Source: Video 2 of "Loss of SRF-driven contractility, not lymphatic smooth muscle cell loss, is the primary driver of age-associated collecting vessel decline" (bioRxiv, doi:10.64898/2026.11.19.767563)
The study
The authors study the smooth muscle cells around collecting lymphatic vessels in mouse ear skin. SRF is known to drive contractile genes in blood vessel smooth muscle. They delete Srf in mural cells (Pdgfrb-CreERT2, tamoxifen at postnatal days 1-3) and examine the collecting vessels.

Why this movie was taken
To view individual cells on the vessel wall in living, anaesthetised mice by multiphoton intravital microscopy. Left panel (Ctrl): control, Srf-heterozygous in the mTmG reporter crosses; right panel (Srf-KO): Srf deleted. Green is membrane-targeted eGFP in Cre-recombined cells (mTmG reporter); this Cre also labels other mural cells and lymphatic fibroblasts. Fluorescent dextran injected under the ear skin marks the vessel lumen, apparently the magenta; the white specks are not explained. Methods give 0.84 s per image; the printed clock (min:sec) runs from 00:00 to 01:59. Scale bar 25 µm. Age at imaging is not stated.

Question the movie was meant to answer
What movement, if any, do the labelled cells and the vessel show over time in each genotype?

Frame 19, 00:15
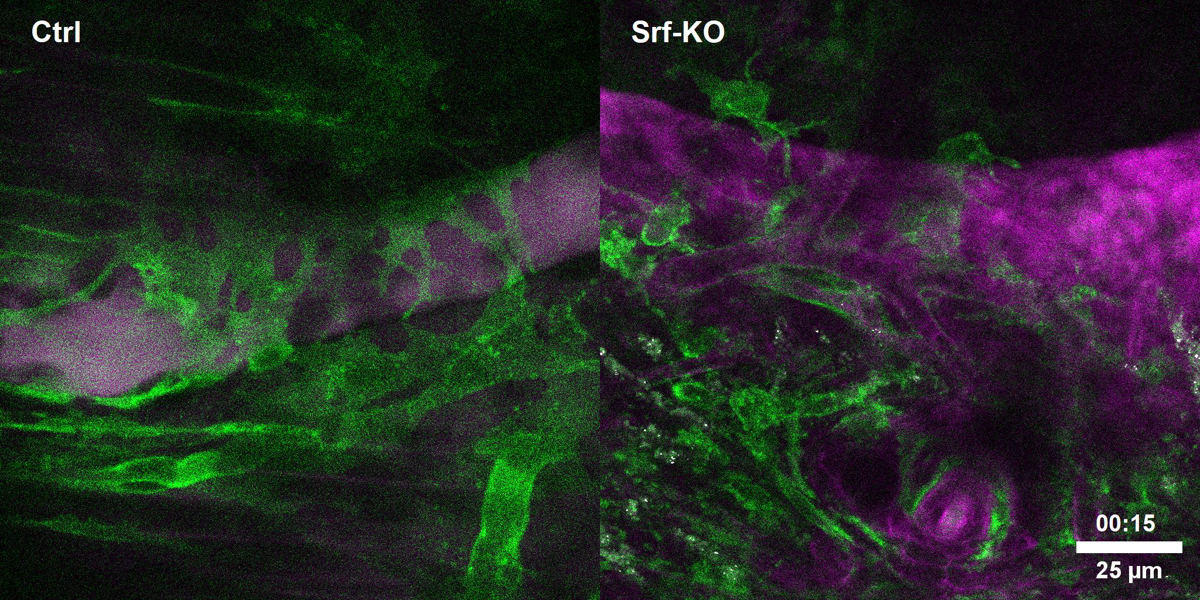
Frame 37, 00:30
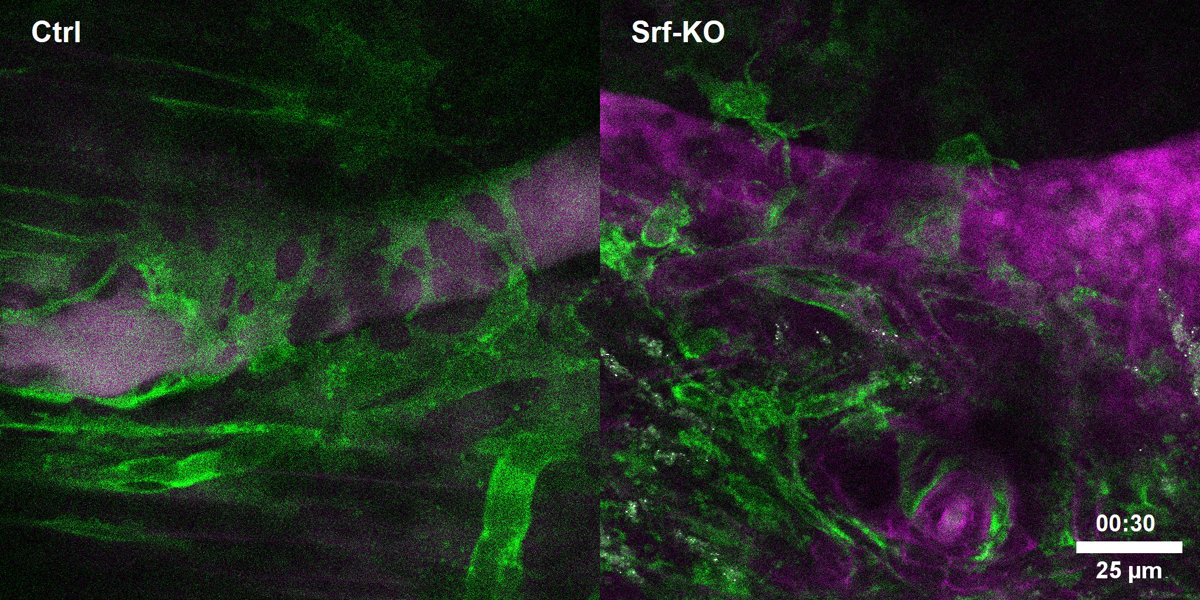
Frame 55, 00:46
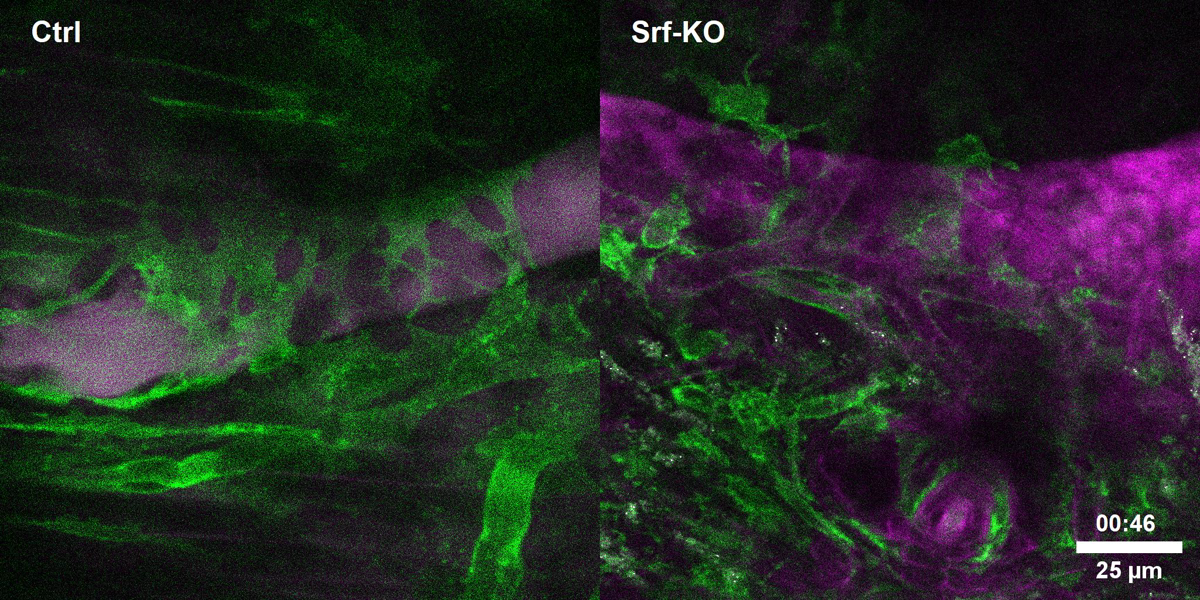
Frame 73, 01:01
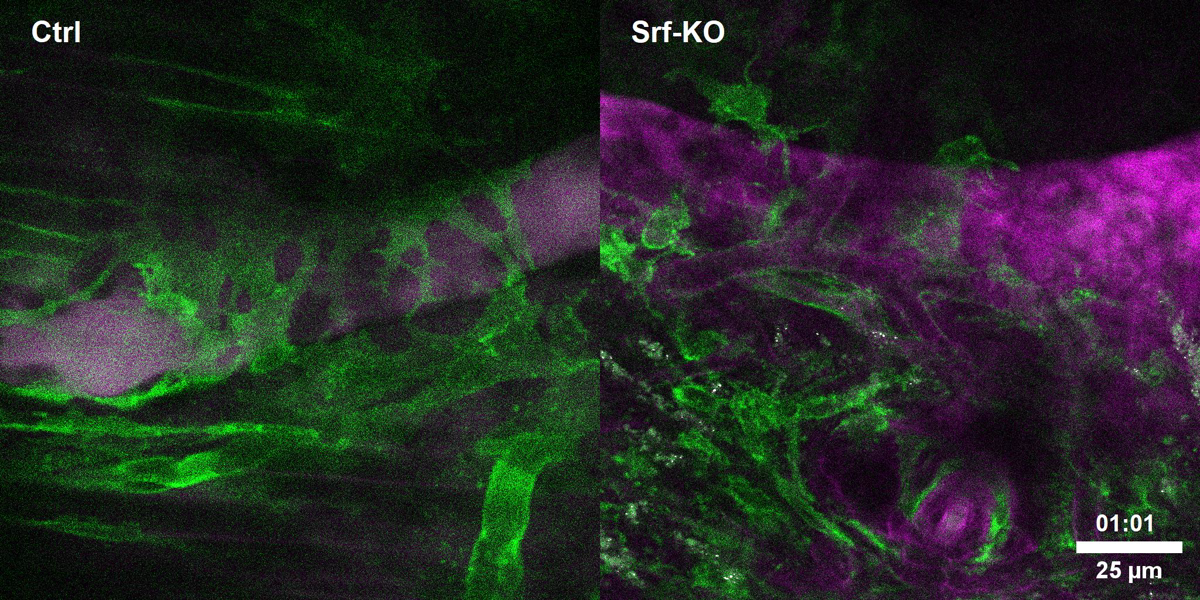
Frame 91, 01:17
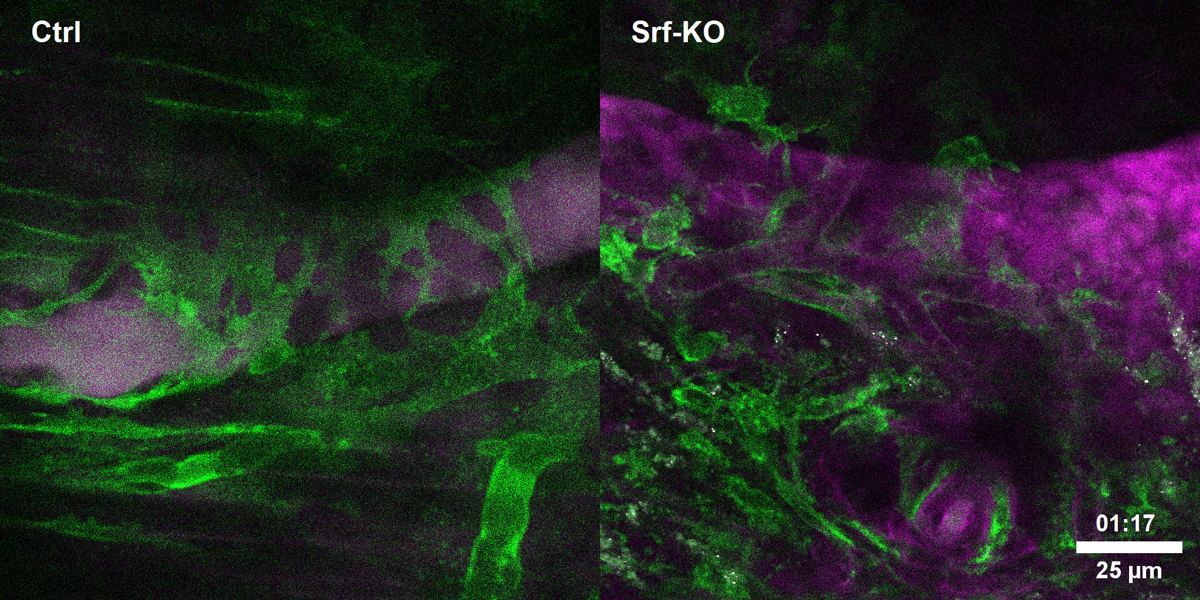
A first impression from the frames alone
One contraction episode may travel slowly along the control collector, near 10 µm/s. My notes time inward movement at about 00:44 in the far stretch, 00:47 at the process in the narrower stretch and 00:54 at the bulge. The three sites lie in that order along the vessel. The two end regions are about 85 µm apart, which gives an apparent speed of about 8 to 9 µm/s. Electrically conducted contractions in other collectors travel at millimetres per second, so this is far too slow for a shared action potential. It is closer to the speed of intercellular calcium waves, or of a mechanical relay in which one shortened piece stretches and activates the next. Note 6 saw a similar short-range handover over a few seconds. This is inference from one ordered sequence, and three independent local contractions could fall in this order by chance.

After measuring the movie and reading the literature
Separate local twitches may mimic slow contraction wave
In a living mouse ear, three patches of one lymph vessel wall did twitch one after another as reported, but this full order was seen once in two minutes and the lower wall between two of the patches stayed still, so separate local twitches explain it better than a slow wave.

The decisive tests, calcium imaging and many repeated cycles, cannot be run on this movie. What can be tested is whether the wall moves as one slow front. Healthy collectors conduct contraction at 8-10 mm/s, so a front at 8-9 um/s would be remarkable.

The reader's timing is right. After correction for tissue motion, the far stretch moves inward at frame 53.2, the middle patch at 57.0 and the lower margin of the bulge at 65.2-66.2, each by 0.5-1 um, over 85 um. The same detector finds inward events at 0 of 8 tissue sites and 0 of 10 knockout sites, from one animal per genotype.

A continuous front is not what is seen. Between the middle patch and the bulge the lower wall is still in 4 of 4 windows, where an injected 1 px shift is recovered in full. The wall beyond the far patch moves later than the patch, and timing within the bulge is flat or slightly reversed. The patches have different schedules: far 1, middle 4 and bulge 6 events. The full order occurs in 1 of 4 middle events, and random shifting of the schedules reproduces such a run in 32% of trials, or 18% when anchored on the far event.

Three measurements pull the other way. The bulge follows the middle patch by 5-9 frames in 2 of 4 events, against a 17% chance. The upper wall drifts inward by 0.6-1.5 px during the episode, even beside the still stretch; it does so almost everywhere at once, and the surrounding tissue shifts by a similar amount. An unplanned correlation has the bulge leading the middle patch by 13-14 frames. Weak coupling between neighbours therefore stays open.

In Video 1's control, 12 of 12 main-segment sites contract within about 0.5 s of the reference site, up to 317 um away, over 12 beats. Two side-branch sites lead by about 1.4 s, still far faster than 8 um/s. That movie cannot resolve the small twitches.

I therefore favour separate local twitches between whole-vessel beats (about 78%). The source paper describes just such 'localized contractile movements' in Video 2, without order or speed (Figure 5). The cause is untested. A likely one is local diastolic calcium release, seen ex vivo in 20 of 43 lymphatic muscle cells and not conducted across cells; in vivo vessels are also less entrained than isolated ones. That a patch is a single cell is likewise inference. The finding adds event times in one vessel, not a new mode of conduction.

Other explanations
1. Slow continuous wave or calcium relay at 8-9 um/s over 85 um (about 4%). For: order and times; middle-to-bulge delay similar in 2 of 4 events. Against: still lower wall in 4 of 4 windows, x=580 late, no leftward timing in the bulge, full order 1 of 4. A calcium wave that does not move the wall in the gap is not excluded.
2. Short-range handover, far to middle (23 um, 3.4 s; 1 of 1 far events) or middle to bulge (2 of 4) (about 11%). Against: middle fires without far in 3 of 4; bulge fires without a matching middle event in 4 of its 6 (21 and 65 match).
3. Stretch by displaced fluid (about 4%). For: bulge at x=210 sits 0.5-1 px outward before firing. Against: near noise; x=140-170 does not; the drift started earlier.
4. Drift, focus or tissue motion producing the events (about 2%). Tissue sites 0 of 8. Slight lumen dimming at 59-61 and the upper-wall drift may be this.
5. One action potential with delayed mechanics (about 1%): 10 s delays and patches firing alone speak against it.

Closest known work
Nearest, PMC12425481 (opened, passages): mouse collector muscle ex vivo shows near-synchronous global calcium flashes plus stochastic local diastolic transients, present in 20 of 43 cells, which are 'not conducted across cells'. Same: local, asynchronous activity beside whole-vessel beats. Differs: calcium ex vivo, against wall motion in vivo here.
PMC7600536 (opened, passages): healthy collectors conduct at 8-10 mm/s; Cx45 loss gives multiple pacemakers that often fail to entrain.
PMC12148206 (opened, passages): about 10 mm/s; in vivo vessels less entrained than ex vivo, fewer muscle cells in the sinus.
PMC6771293: not in the open collection.
Searches found no ~10 um/s lymphatic contraction. Left as new: only sub-micron event times for patches of one vessel; the twitches themselves are in the source paper.

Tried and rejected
Global registration misses local wall motion. Wide-window flow smeared patches and gives apparent motion at x=380 (0.9 px) that small windows do not. My earlier statement that the order does not recur was too strong: middle-to-bulge recurs in 2 of 4. My earlier statement that Video 1 lags are 0-0.5 s holds for the main segment only, not the side branch. The contraction at frames 136-137 is near-synchronous at lower wall x=60-300 (t50 136.0-136.8), but tissue also shifts then, so its right half is ambiguous and unused. The bulge-leads-middle correlation is unplanned and rests mainly on 65-79 and 104-117. A check ran out of memory and the end of a check failed; those lost parts are not relied on.

